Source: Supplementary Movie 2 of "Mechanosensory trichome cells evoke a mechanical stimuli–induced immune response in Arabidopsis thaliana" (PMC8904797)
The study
The authors apply falling water drops, brushing or single-cell touch to leaves of Arabidopsis thaliana and test how the leaves respond, including calcium, gene expression and resistance to microbes. Part of the work concerns trichomes, hair-like cells that project from the leaf epidermis and are ringed at the base by skirt cells.

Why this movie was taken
It tests touch on trichomes themselves rather than brushing of the whole leaf surface. Plants are wild type (Col-0) carrying 35Spro:GCaMP3, a GFP-based sensor of cytosolic calcium (green, brighter when calcium rises). Trichome necks were flicked by hand with a silver chloride wire; the matching figure used a 2-week-old seedling and mentions a single trichome, so how many were flicked here, and when, is unsure. Single panel, fluorescence stereomicroscope with 1x objective. The printed clock runs from 0.0 to 330.3 s over 432 frames (about 0.77 s apart if even). Scale bar 0.2 mm.

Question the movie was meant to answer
Does cytosolic calcium change in the leaf when a trichome is flicked, and if so, where and when?

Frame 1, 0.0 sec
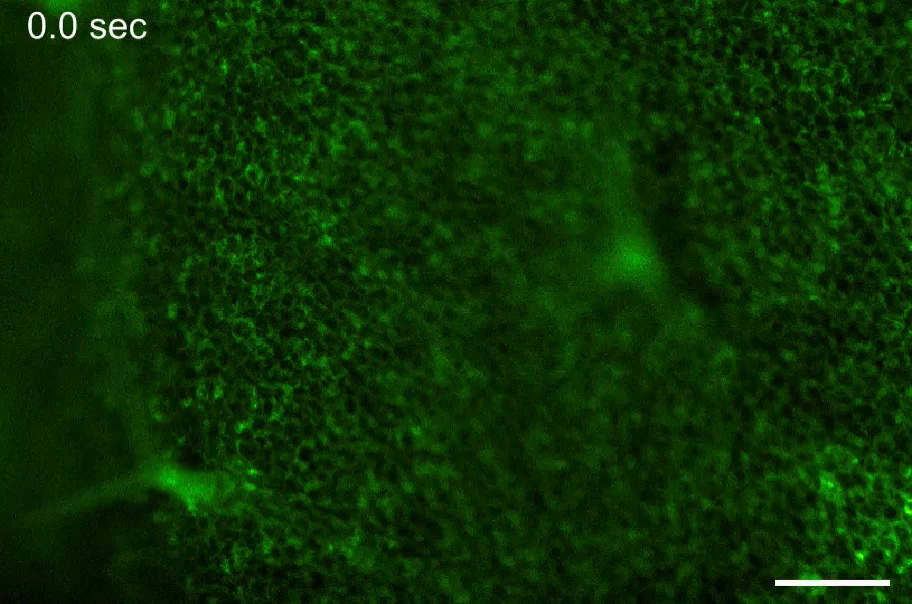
The leaf is at rest, with cytosolic calcium low and no cell group standing out as responding. Two trichomes rise from this blade, one near the margin and one over the middle. Each is a single giant branched epidermal cell, anchored in a ring of skirt cells above the photosynthetic mesophyll. The central one blurs because its stalk and branches stand above the focused leaf surface.

Plant cells generally hold cytosolic calcium near 100 nM by pumping it into the vacuole, ER and cell wall, so opening channels lets it rush in within seconds. GCaMP3 brightens when calcium binds its calmodulin domain. Here it gives dim, thin outlines around dark cell interiors, as expected of cytosol squeezed to the edge by vacuole and chloroplasts. The rounder outlines are probably partly mesophyll.

Both trichomes look somewhat brighter than the blade, but with a single-intensity sensor this could reflect thick cytoplasm, sensor amount or autofluorescence rather than raised calcium. The same caution applies to the brighter patch of cells in the lower corner of the blade, away from both trichomes.

Flicking a neck will bend this lever-like cell and load its base. The test is whether calcium rises in the trichome, its skirt cells or the tissue beyond.

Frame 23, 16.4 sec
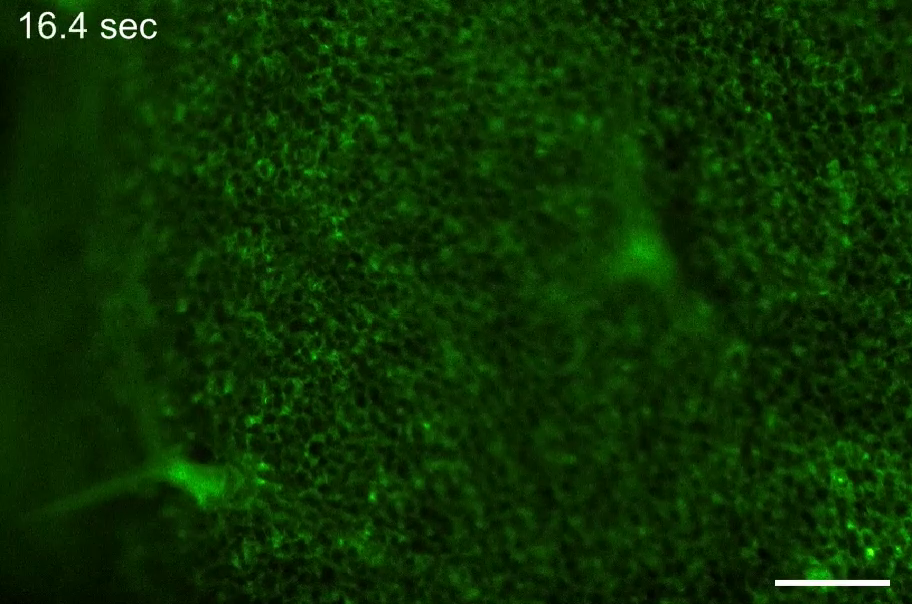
The leaf is still at resting calcium: over these 16 seconds neither trichome, nor the tissue around its base, brightens beyond small fluctuations, and no front spreads through the blade. The whole blade shifts slightly near the end, with both trichomes moving along with it. The marginal trichome's branch looks crisper, which fits a small change in focus better than a calcium rise. Neither trichome visibly bends relative to its base and no wire is seen, so there is no evidence yet of a flick.

The brighter patch in the lower corner holds roughly steady, as do both trichomes. That favours a standing difference, such as sensor amount, tissue thickness or focus, over a passing calcium transient, though sustained high calcium is not excluded. Pumps are probably balancing leak into the cytosol. This quiet stretch also suggests that neither the imaging light nor the slight movement is enough to trigger a visible response, giving a useful baseline.

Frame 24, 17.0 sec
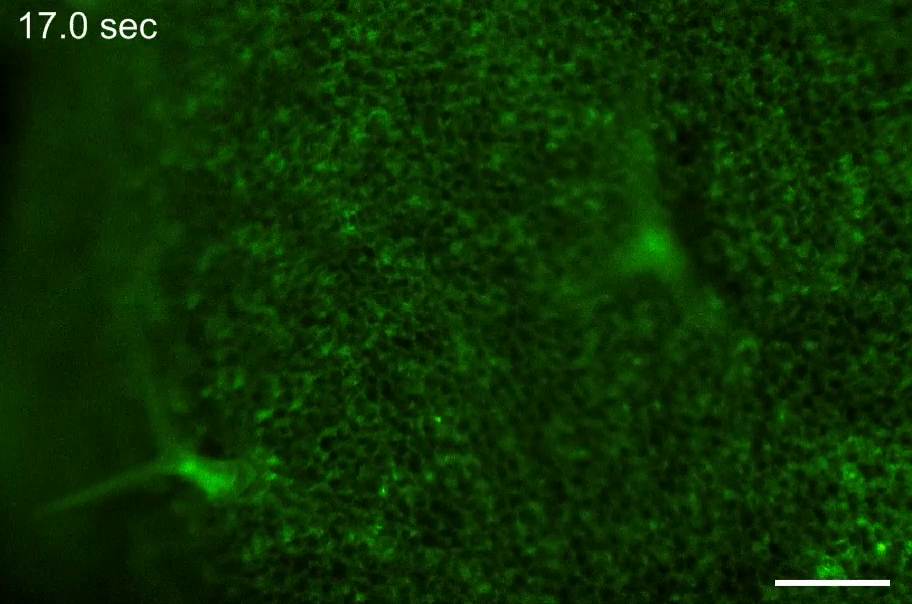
The leaf is being displaced as a body, but its cells still show no calcium response. In about 0.6 s the blade shifts by roughly 20 µm, a little over a tenth of the scale bar. Both trichomes and the bright cells in the lower corner move with it by similar amounts, so neither trichome clearly bends on its base. The cells near the margin blur while the marginal trichome's upright branch shows slightly better, which fits the blade tilting or changing height rather than a change in calcium.

The cells beside the marginal trichome's base, probably including skirt cells, keep their earlier brightness, and the trichome itself gains little beyond what refocusing could give.

The push may come from the wire touching a trichome or the leaf, but no wire is visible. If force has just arrived, the lack of a rise does not yet rule out a response: channels can open within milliseconds, yet enough calcium must accumulate and bind GCaMP3 before brightening shows.

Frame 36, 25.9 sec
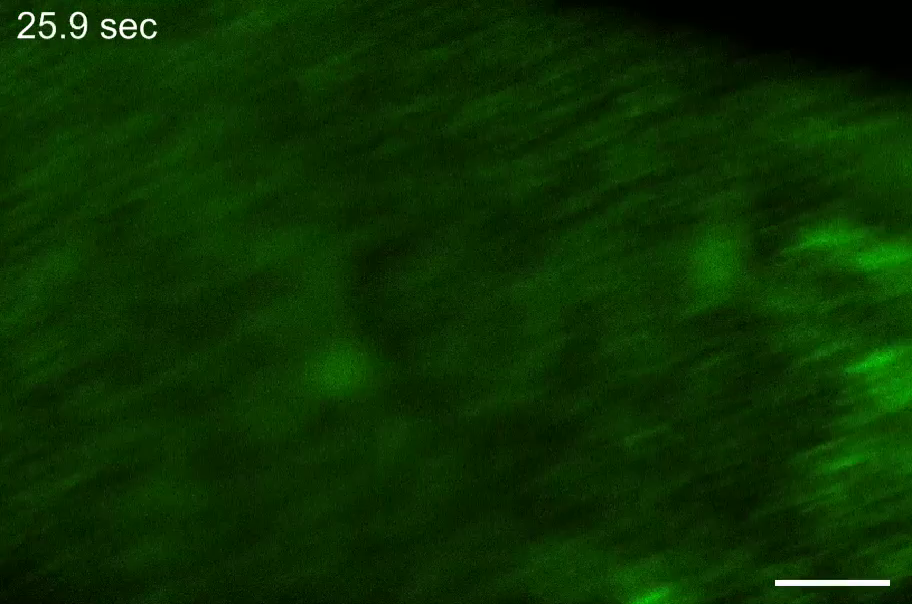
The leaf first sits at resting calcium, then moves as a whole. Until about 20 s, neither trichome nor the tissue around its base brightens, so the earlier nudge had set off no visible response about three seconds on. From about 22 s the blade slides roughly 0.6 mm, carrying the marginal trichome out of view and bringing in a third one. The central and third trichomes keep their spacing, so neither is yet seen bending at its neck. At 25.3 s a straight-edged, opaque object begins to cover the blade beyond the third trichome, and by 25.9 s it covers more. It is probably the wire, pressing the leaf along before it reaches the central trichome.

The central trichome and blade look dimmer because smear and defocus spread their signal, so this is no evidence of falling calcium. More usefully, the trichome has not brightened either: dragging the whole leaf for some four seconds has not yet raised calcium there visibly. The bright cells beyond the third trichome lay outside the earlier field. Without a baseline, raised calcium there cannot be separated from more sensor, thicker tissue or a raised surface.

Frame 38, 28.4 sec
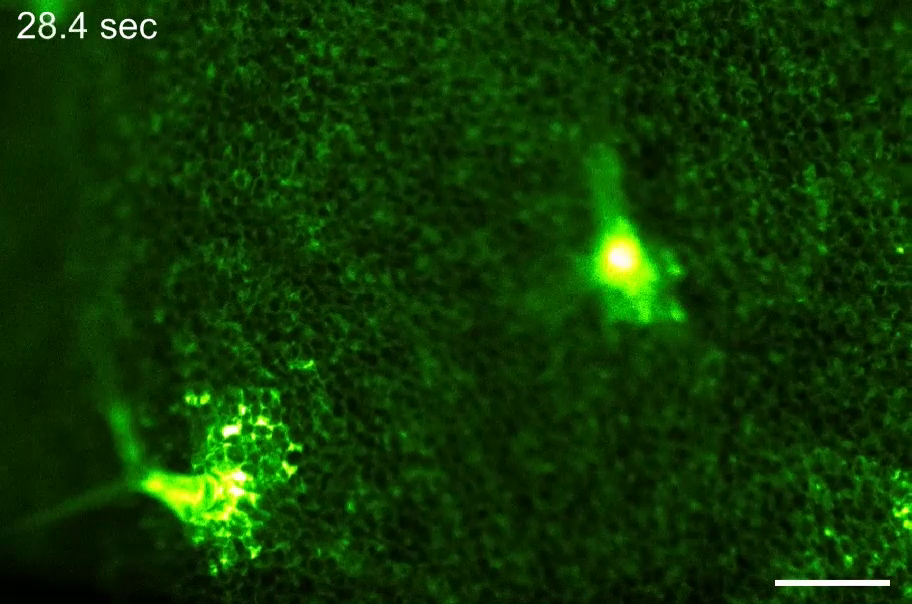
The leaf is now raising cytosolic calcium in both trichomes and in the cells at their feet, the first response clear of the earlier baseline. The central trichome was still unlit at 25.9 s and is several times brighter at 27.2 s, so its calcium rose within about 1.3 s. In that time the opaque bar, probably the wire, passed from one side of it to the other: at 27.2 s it lies across the marginal trichome with leaf visible on both sides. Cells around the marginal base already shine at the bar's edge, so that site had responded by then too.

At 28.4 s, with the blade sprung back, the marginal stalk and a sharply bounded patch about 0.2 by 0.3 mm around its base are lit. Neighbouring cells stay dim in the same focus, so refocusing cannot explain the contrast. A few cells at the far edge of the field, some 0.5 mm from the central trichome, are also bright.

Probably one sweep bent both trichomes in turn, opening calcium channels in the stalk, base and adjoining cells. The marginal patch extends well beyond one skirt ring within about a second, so many of its cells were probably strained directly. The order of trichome, skirt and neighbours is not visible.

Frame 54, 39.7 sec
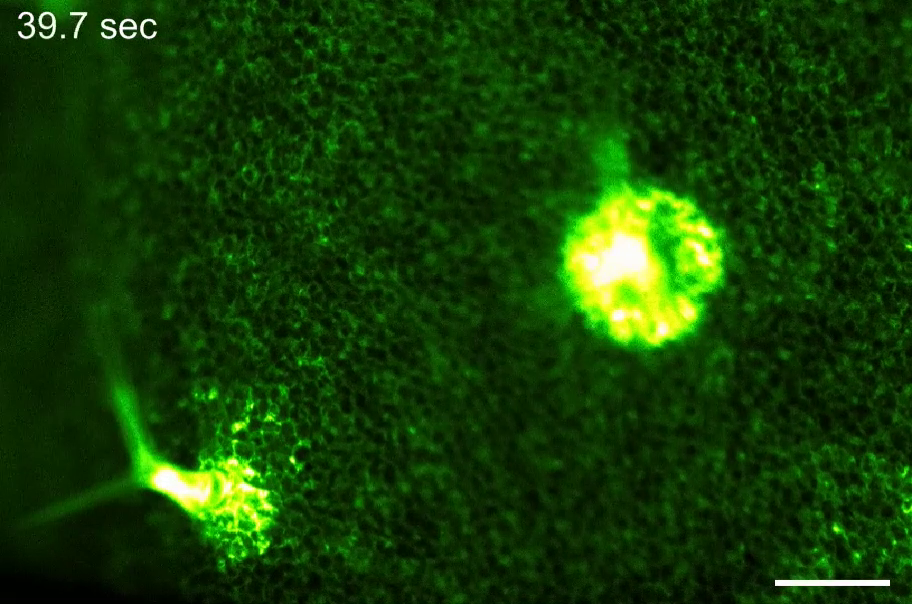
Cells around the central trichome are joining the calcium response outward from its base. At 28.4 s its base glows with scattered cells to one side; by 39.7 s a nearly round, sharp-edged disc about 0.28 mm across is lit, while the blade beyond stays dim. The edge advances roughly 4–6 µm/s, through cells lighting up one after another in an almost still leaf, so glare from the saturated base cannot explain it. A released signal spreading through the cell walls and opening channels in each cell it reaches could do this, as could a cell-to-cell relay. In touched or wounded Arabidopsis leaves, similar slowing radial waves run together with a wave of extracellular glutamate, and the wound wave needs neither open plasmodesmata nor the RBOHD oxidase that makes reactive oxygen [PMC9586480]. A small cluster that lit early, before the disc reached it, was perhaps strained directly.

At the marginal trichome, the stalk and a compact zone at its foot brighten, while cells farther into the blade fade, presumably as pumps clear calcium. Direct strain now seems likelier than relay for those outer cells. The bright cells at the far edge of the field fade in the same way, and no wave is seen leaving them. Responses around both bases suggest both trichomes were disturbed.

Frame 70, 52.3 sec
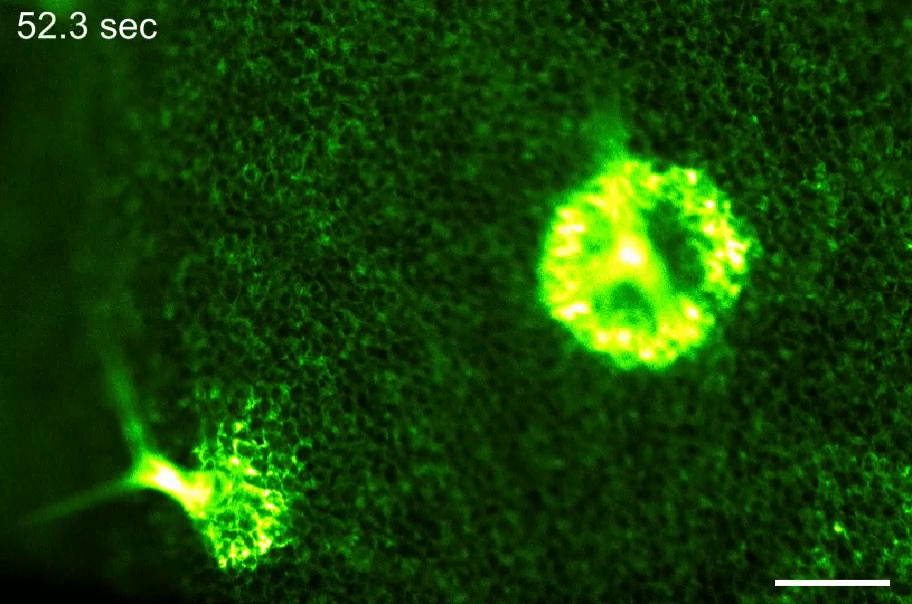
The wave around the central trichome is becoming a ring: cells at its edge keep raising calcium while cells behind it recover. The lit area widens from about 0.28 to 0.37 mm, and its front slows from roughly 4 to 3 µm/s. The slowing fits a signal diluted as it spreads from a local source, though a relay losing strength could look the same. Inside, dark gaps deepen between three glowing arms, probably the raised trichome itself, blurred and still above rest but dimming. Recovery close behind the front means each cell fires a transient, presumably ended by channel closure and pumps returning calcium to vacuole, ER and wall.

At the marginal trichome, the stalk dims while cells farther from its foot brighten, so a weaker, less regular spread now appears there too. Some lie in tissue that lit at about 28 s and then faded, perhaps responding a second time to a relayed signal. The tissue between the two trichomes stays quiet, so these remain separate local responses.

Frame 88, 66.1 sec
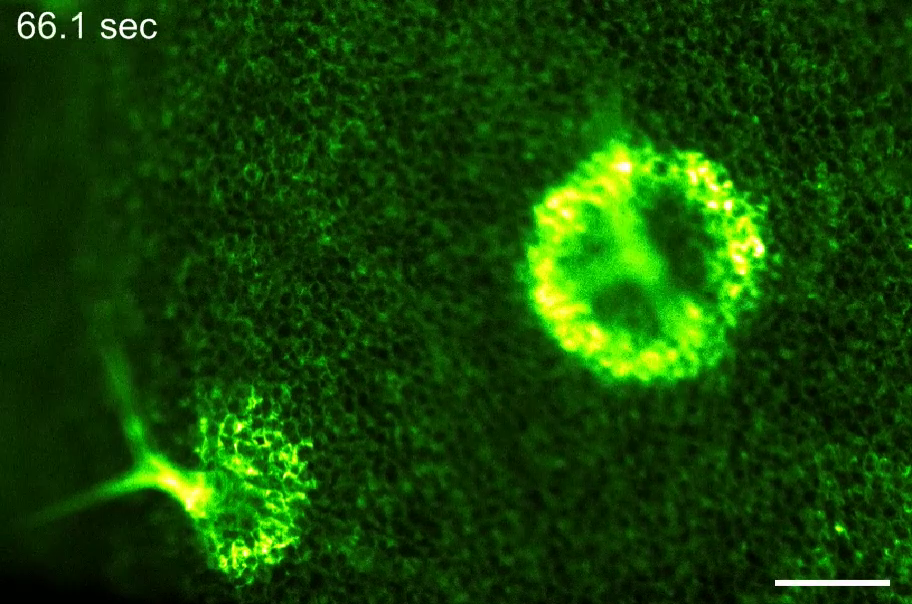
The wave around the central trichome is still recruiting cells, but it is running down. The lit ring widens only from about 0.37 to 0.41 mm across, so its front has slowed to roughly 1.6 µm/s. Cells inside keep recovering: the gaps between the trichome's arms enlarge and darken, while the arms hold their shape as their saturated junction fades. The trichome's own calcium is therefore falling while cells at the edge are still rising, so the outer cells do not need a continued high level in the trichome.

The marginal trichome now follows the same pattern. Its stalk dims, cells by its foot fade, and an arc of cells farther out lights up, its edge moving at about 2 µm/s. This matching sequence strengthens the case for relay there.

Steady slowing is what a limited pulse of diffusing signal would produce as it thins toward the level needed to trigger cells, though a weakening cell-to-cell relay remains possible. The tissue between the trichomes stays quiet.

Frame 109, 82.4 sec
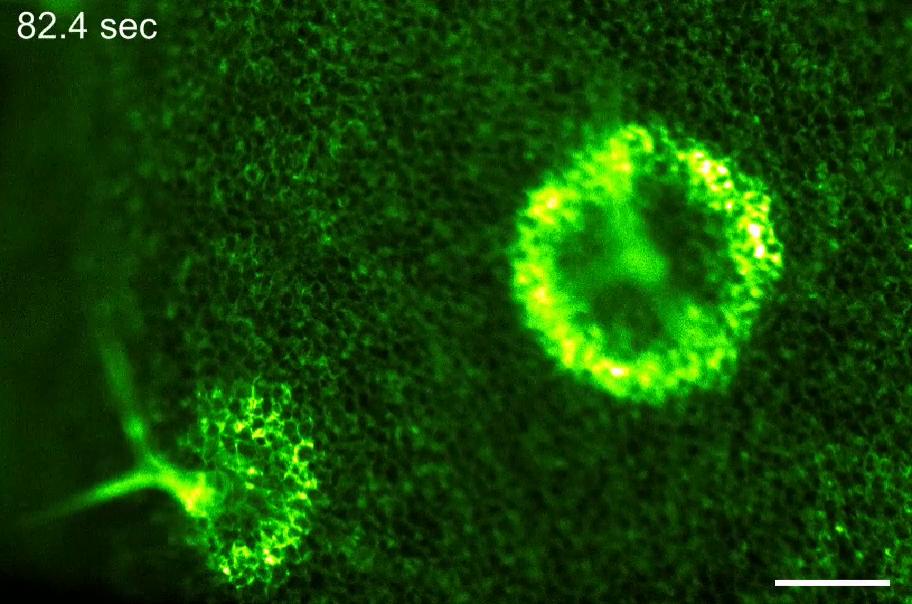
Cells around the central trichome are still passing the calcium response outward, and the front keeps slowing. The lit ring widens from about 0.42 to 0.47 mm across, so its edge moves at roughly 1.3 µm/s. A pulse of diffusing signal thinning as it spreads would slow like this; a weakening relay is not excluded.

Behind the front, recovery keeps pace: the quiet interior grows and the trichome's own arms and junction dim further. The ring itself fades slightly and unevenly, so cells may be responding less strongly, or sensor content may vary.

Around the marginal trichome, spread continues slowly into the blade, its edge gaining some 15–20 µm while stalk and foot keep dimming. The marginal trichome itself shows a separate event: the branch that points outward beyond the leaf edge brightens from its junction toward its tip, while its outer half is still dim. The branch holds its position and focus, so calcium, or the sensor-bearing cytoplasm that reports it, is probably moving out along this one giant cell. This signal runs away from the leaf, so the cell's tip responds much later than its base.

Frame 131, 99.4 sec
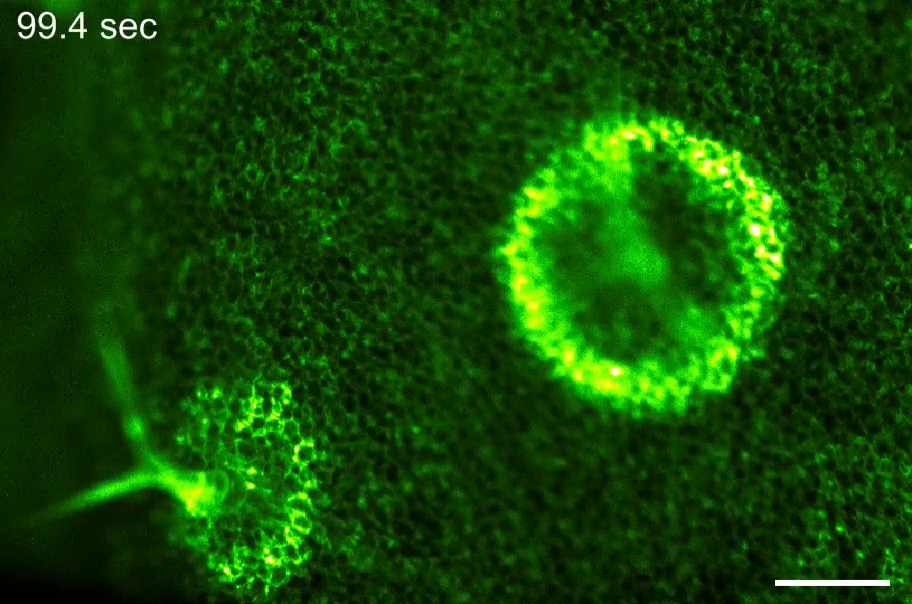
The wave around the central trichome is losing reach: cells at its edge are still raising calcium, but more slowly, while cells behind them keep recovering. The ring widens from about 0.47 to 0.50 mm across, so its front moves at roughly 1 µm/s, continuing the steady slowing. In wounded Arabidopsis leaves, local calcium waves have been explained by apoplastic diffusion of amino acids such as glutamate, and touch sets off a glutamate wave too [PMC9586480]. A spreading, thinning pulse would fit here, though a fading relay could look similar.

The lit band narrows along parts of its inner side as the quiet interior grows, so clearance is outpacing recruitment there. The central trichome dims further.

Around the marginal trichome, the outer limit of responding cells barely moves and cells within fade slightly, which suggests its signal has probably fallen near or below threshold. In its outward branch, brightness keeps travelling toward the tip and has now passed roughly the halfway point. The tissue between the two sites stays quiet.

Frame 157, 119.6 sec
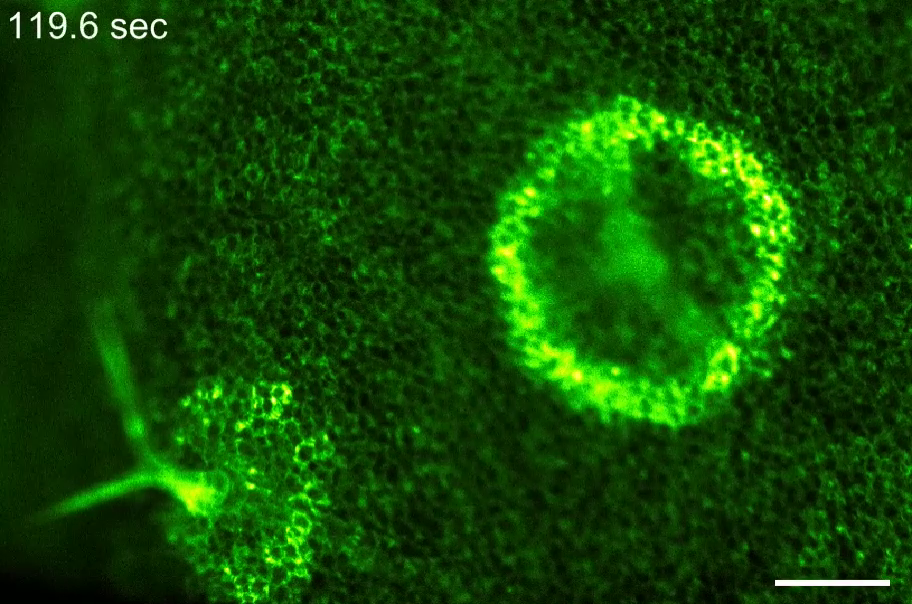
Leaf cells around the central trichome keep joining the calcium wave, but more weakly and unevenly. The ring widens from about 0.50 to 0.55 mm, so its front averages roughly 1 µm/s, hardly slower than in the last interval. It advances faster along the ring's longer axis, and beyond the side facing away from the margin a few cells light up ahead of dim neighbours. The signal is probably near threshold there, so differences in cell sensitivity, or in the path between cells, begin to show.

Ring cells peak lower as those inside recover. The band is about 90 µm wide, or a few cells, so at this speed each cell's transient lasts about a minute or more. Since about 50 s the ringed area has grown at a roughly steady rate, as a diffusing signal would produce, though relay is not excluded.

Around the marginal trichome, single cells at the rim still light up, so that spread had not stopped, as I implied, but creeps on.

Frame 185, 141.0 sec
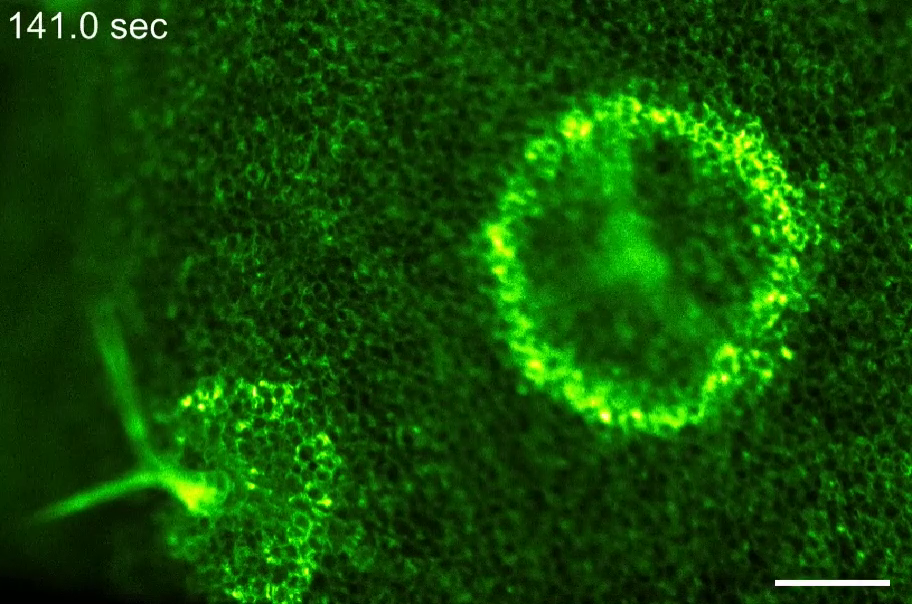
Leaf cells around the central trichome still pass the calcium response outward, but recovery is overtaking recruitment. The ring grows from about 0.55 to 0.59 mm across, its front averaging roughly 0.8–1 µm/s, while its band thins, most clearly on its lower side, and breaks into single bright cells near one trichome arm. The ringed area still grows at a roughly steady rate, as a diffusing signal would produce, while the cells it reaches peak lower, as expected if that signal is thinning.

Spread is most ragged on the side facing away from the margin, where scattered cells light ahead of dim neighbours. Cells inside show no clear second response. If a diffusing signal is still most concentrated near its source, those cells have probably adapted, for example through receptor desensitisation; otherwise the signal there has been cleared.

The central trichome's junction barely changes. Around the marginal trichome, rim cells brighten as the edge creeps outward, and in its outward branch the bright stretch keeps moving toward the tip while the part near the junction fades.

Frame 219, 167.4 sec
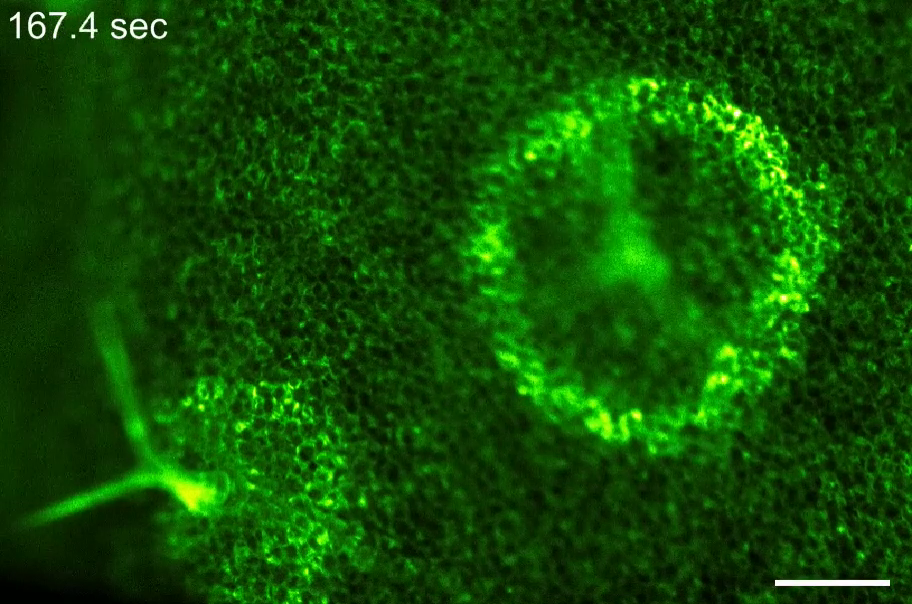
Leaf cells around the central trichome are still relaying the calcium response or answering a spreading signal, but each newly recruited group rises less. The ring widens from about 0.59 to 0.63 mm, so its front averages roughly 0.6–0.8 µm/s. Its brightest cells at 141 s dim in place while dimmer cells just outside light up. Gaps now open toward the margin and at the top, as cells there recover without equally strong replacements.

The ringed area has grown at a roughly steady rate since the ring formed, which suits diffusion without excluding relay. The weakening peaks fit a diluted signal reaching only the more sensitive cells strongly.

The central trichome's junction changes little. It stays about a third brighter, relative to the blade, than before the disturbance, so its recovery is probably incomplete, unless focus differs. Around the marginal trichome, upper rim cells fade while cells lower and farther into the blade brighten, and a quiet strip still separates the two responses. Its outward branch is now lit most strongly in its outer part, so the slow signal along that cell is approaching the tip.

